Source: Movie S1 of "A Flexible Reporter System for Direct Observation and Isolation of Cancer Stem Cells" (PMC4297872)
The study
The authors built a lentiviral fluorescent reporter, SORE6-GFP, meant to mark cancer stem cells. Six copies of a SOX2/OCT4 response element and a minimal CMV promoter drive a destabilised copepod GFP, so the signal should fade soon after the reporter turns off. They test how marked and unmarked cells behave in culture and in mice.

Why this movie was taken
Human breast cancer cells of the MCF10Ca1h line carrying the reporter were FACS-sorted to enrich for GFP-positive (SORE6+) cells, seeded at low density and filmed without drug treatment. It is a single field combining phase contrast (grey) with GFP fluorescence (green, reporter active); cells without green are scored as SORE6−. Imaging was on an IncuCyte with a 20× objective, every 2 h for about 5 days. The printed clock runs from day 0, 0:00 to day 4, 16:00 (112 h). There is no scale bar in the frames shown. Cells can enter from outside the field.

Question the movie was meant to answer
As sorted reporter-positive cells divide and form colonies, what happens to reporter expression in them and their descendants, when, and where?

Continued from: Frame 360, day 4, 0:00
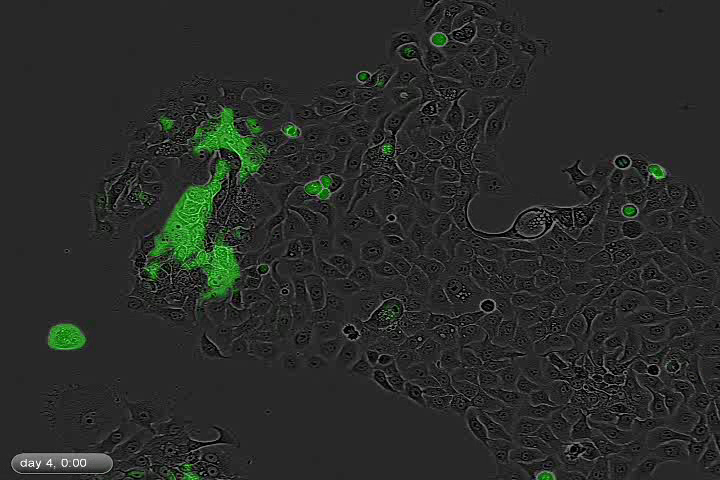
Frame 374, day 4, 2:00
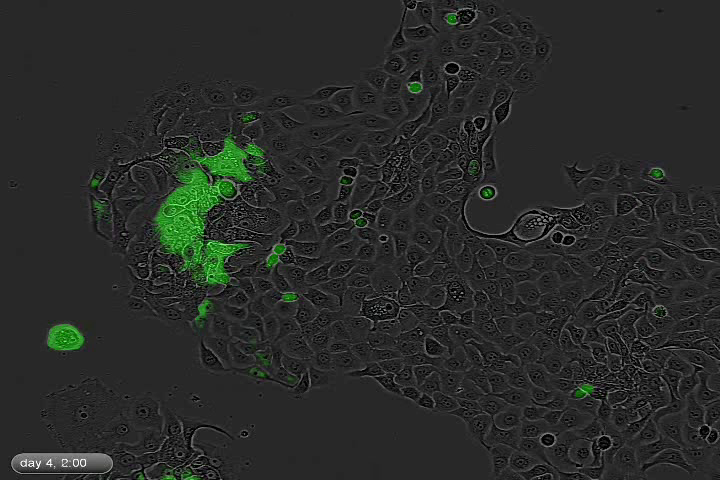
The SORE6+ remnant is remodelling without losing more signal. Within 2 h its elongated body shortens and broadens into a crescent that meets the upper positive group and curves around the granular SORE6− cells, while its lit area stays essentially the same. Cell movement therefore drives this change of shape. The nearly one third of the lit area lost between 92 and 96 h is not regained, and the enclosed cells show no recovery of GFP, so that earlier narrowing was not movement alone. A large positive cell rounded at the crescent's inner edge is probably entering mitosis.

In the neighbouring sheet, the tight positive cluster is gone, and two touching round pairs nearby are mostly dim. One pair has a faintly positive and a dark member, possibly sisters with unequal GFP, but their parentage is unproven. A brighter pair sits below, beside the island. Dim GFP in rounded cells supports a graded reporter state. Faint patches also appear in flat cells at the lower margin, so rounding does not explain every reappearance; reactivation or movement could.

The fading speckled cell is now dark, while the angular cell remains positive and undivided.

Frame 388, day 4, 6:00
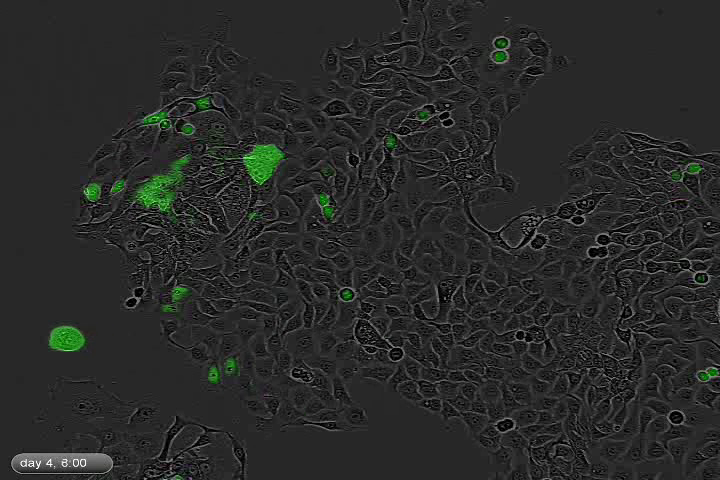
The island's SORE6+ core is breaking up and mostly going dark. By the printed clock this frame is 8:00, 104 h. At 100 h the crescent has stretched into a lobed band with a tail of positive cells, so movement comes first; by 102 h about two fifths of the lit area has gone within one 2 h interval, and by 104 h only a small, uneven remnant and a few separate cells remain, less than half of what was lit at 98 h. Granular dark cells occupy its place, best explained by falling SOX2/OCT4-type activity and GFP clearance, with dispersal contributing. One broad, flat positive patch, probably two or more cells, has detached from the upper group and stays bright, so spreading alone does not extinguish a strong reporter.

In the sheet, what appears to be one vacuolated cell is dark at 98 h, rounded and speckled with GFP at 100 h, flatter and dimmer at 102 h, then dark. That supports weak GFP revealed by rounding.

A touching positive pair at the upper end shows SORE6+ cells probably still divide. The angular cell remains positive and undivided.

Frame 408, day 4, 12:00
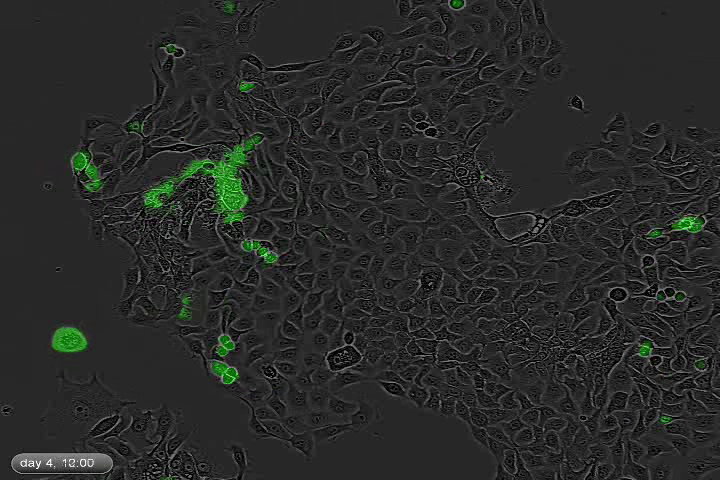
SORE6+ cells regain a little ground around the old island, without undoing its loss. By 106 h, positive cells reappear near its upper rim and several positive spheres round up, probably for mitosis. By 108 h, the remnant and the broad bright patch lie in one branched band arching over granular dark cells. The lit area there is up by about 30% since 104 h, yet still little more than half of that at 98 h. Movement and rounding probably explain part of the rebound and reactivation could contribute, but the enclosed cells stay SORE6−.

Division may supply new positives. One sphere below the island at 106 h is replaced at its site by about four touching positive round cells, more than one division yields. At the lower margin, touching positive groups stand where a sphere and flatter positive cells had been, fitting inheritance by daughters. Other spheres beside the island leave dark sheet by 108 h, so inheritance is not uniform.

The round lone cell regains one large vacuole without visible GFP; the angular cell stays positive and undivided.

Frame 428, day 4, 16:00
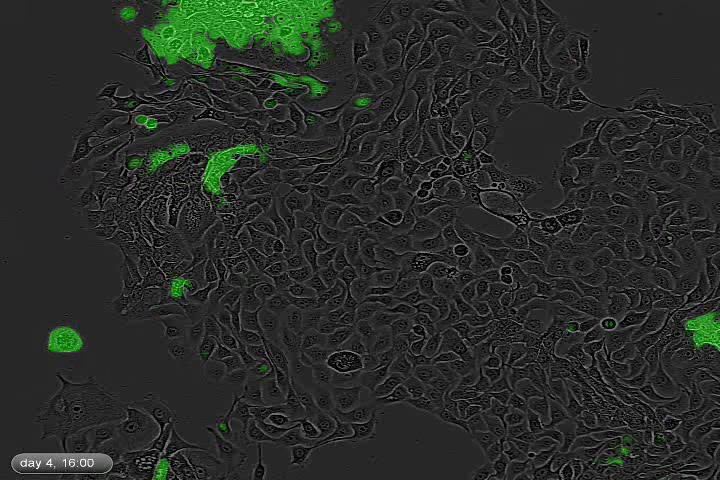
A strongly SORE6+ colony is migrating in from beyond the upper edge and deforming its neighbours. Positive cells appear there by 110 h and form a broad, cohesive mass by 112 h; as it arrives, the sheet's upper cells are displaced and stretched along its front, probably by crowding. The angular cell barely moves, so a field shift is not the cause. The newcomers make up more than half of all lit area at 112 h, while the old island's lit area shrinks further, so this gain is largely immigration, not reactivation. A bright patch at the sheet's far flank probably also entered.

The island's positive band splits by 110 h into a fading patch and a compact body that stretches into a crescent by 112 h; the granular cells it curves around stay SORE6−. The touching positive groups below and at the lower margin have mostly faded or dispersed, so the inheritance I inferred was short-lived at best.

The angular cell remains positive and undivided to the end. Sorted SORE6+ cells thus probably regenerate a SORE6− majority, although possible negative founders keep the mixed cluster from proving it; fading within the island is stronger evidence.

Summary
SORE6-GFP reports SOX2/OCT4-type transcriptional activity. Because the GFP is destabilised, a cell must keep transcribing it to stay lit. Lit cells sit at a display ceiling, so the movie shows mainly which cells are above threshold. At 0 h nearly all cells were positive, apart from one partly dark body that may have included a SORE6− founder. As that body spread, its lit share fell from about two fifths at 10 h to one sixth at 14 h; it recovered to about two fifths by 56 h, then collapsed to under one tenth by 68 h, leaving a mostly SORE6− sheet that kept proliferating. The positive island grew through probable divisions and stayed almost wholly lit for two days. Dark nucleated cells appeared at its edges at 48–52 h and formed a rim by 68–72 h, while its lit area still rose to a peak near 78 h. It faded from within from about 82–84 h, and by 104 h only about a quarter of the peak lit area remained, in moving remnants, with a small rebound at 106–108 h. Graded fading in cells still in place suggests reporter shutdown and GFP clearance, with migration reshaping the positive areas. By 112 h SORE6− cells dominated, although a strongly positive colony had migrated in. One undivided cell stayed positive throughout.

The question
The movie answers this partly. Sorted SORE6+ cells first make positive descendants: the island's lit area grew more than sixfold in 78 h. They then probably generate SORE6− ones, mostly from day 2, first at colony margins and later inside the colony. The strongest evidence is the island: almost fully lit at day 1, 18:00, dark cells at two edges by day 2, 0:00–4:00, dark-rimmed at day 3, 0:00, and holed from within at day 3, 16:00–20:00. The mixed cluster's fall from day 2, 8:00 to 20:00 agrees, and its lit area fell by about 60%, which negative founders alone cannot explain. Sorted SORE6+ MDA-MB-231 cells also regenerate SORE6− cells, but were still 84–90% positive at passage 3 [PMC11438702], so visible loss here is fast. Loss is not universal, since positive cells persist at day 4, 16:00, more than half of their area in immigrants. Lineages cannot be followed through crowding, so asymmetric division and negative-to-positive switching remain unproven, as does whether reporter loss means loss of stem-cell function.

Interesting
1. GFP repeatedly appears in rounded cells within the dark sheet and vanishes as they flatten (80–102 h). From 82 to 96 h nearly half of rounded cells are lit, against 1–3% of the flat sheet's area. Many "negative" cells may be weak positives, lifted above the display threshold by thickness; GFP build-up before mitosis, or faster cycling of positive cells, could also contribute. I am moderately confident; dark round pairs show that rounding is not sufficient. Test: unthresholded imaging normalised to a constitutive red protein.

2. The angular cell stays lit but undivided for 112 h, while its vacuolated counterpart begins to dim at about 70 h, as it stretches and the dark sheet reaches it, and has no visible GFP by 92 h. Reporter activity and cycling can separate, perhaps through arrest or stress after sorting. The observation is firm, but it rests on two cells. Test: FUCCI, senescence staining and GFP decay after blocking translation.

3. Whole colonies lose signal at different times: the mixed cluster largely by 68 h, while the island was still gaining lit area. Local density, contact or paracrine signals could set the timing, or inherited state or lentiviral silencing could. In T47D cells, medium from stem-like (ALDH+) cells lowers the stem-like fraction [PMC8927306], so a secreted signal is plausible. Confidence is low. Test: barcoded clones at controlled density, SOX2/OCT4 staining, and re-sorting dark cells to see whether they reactivate.

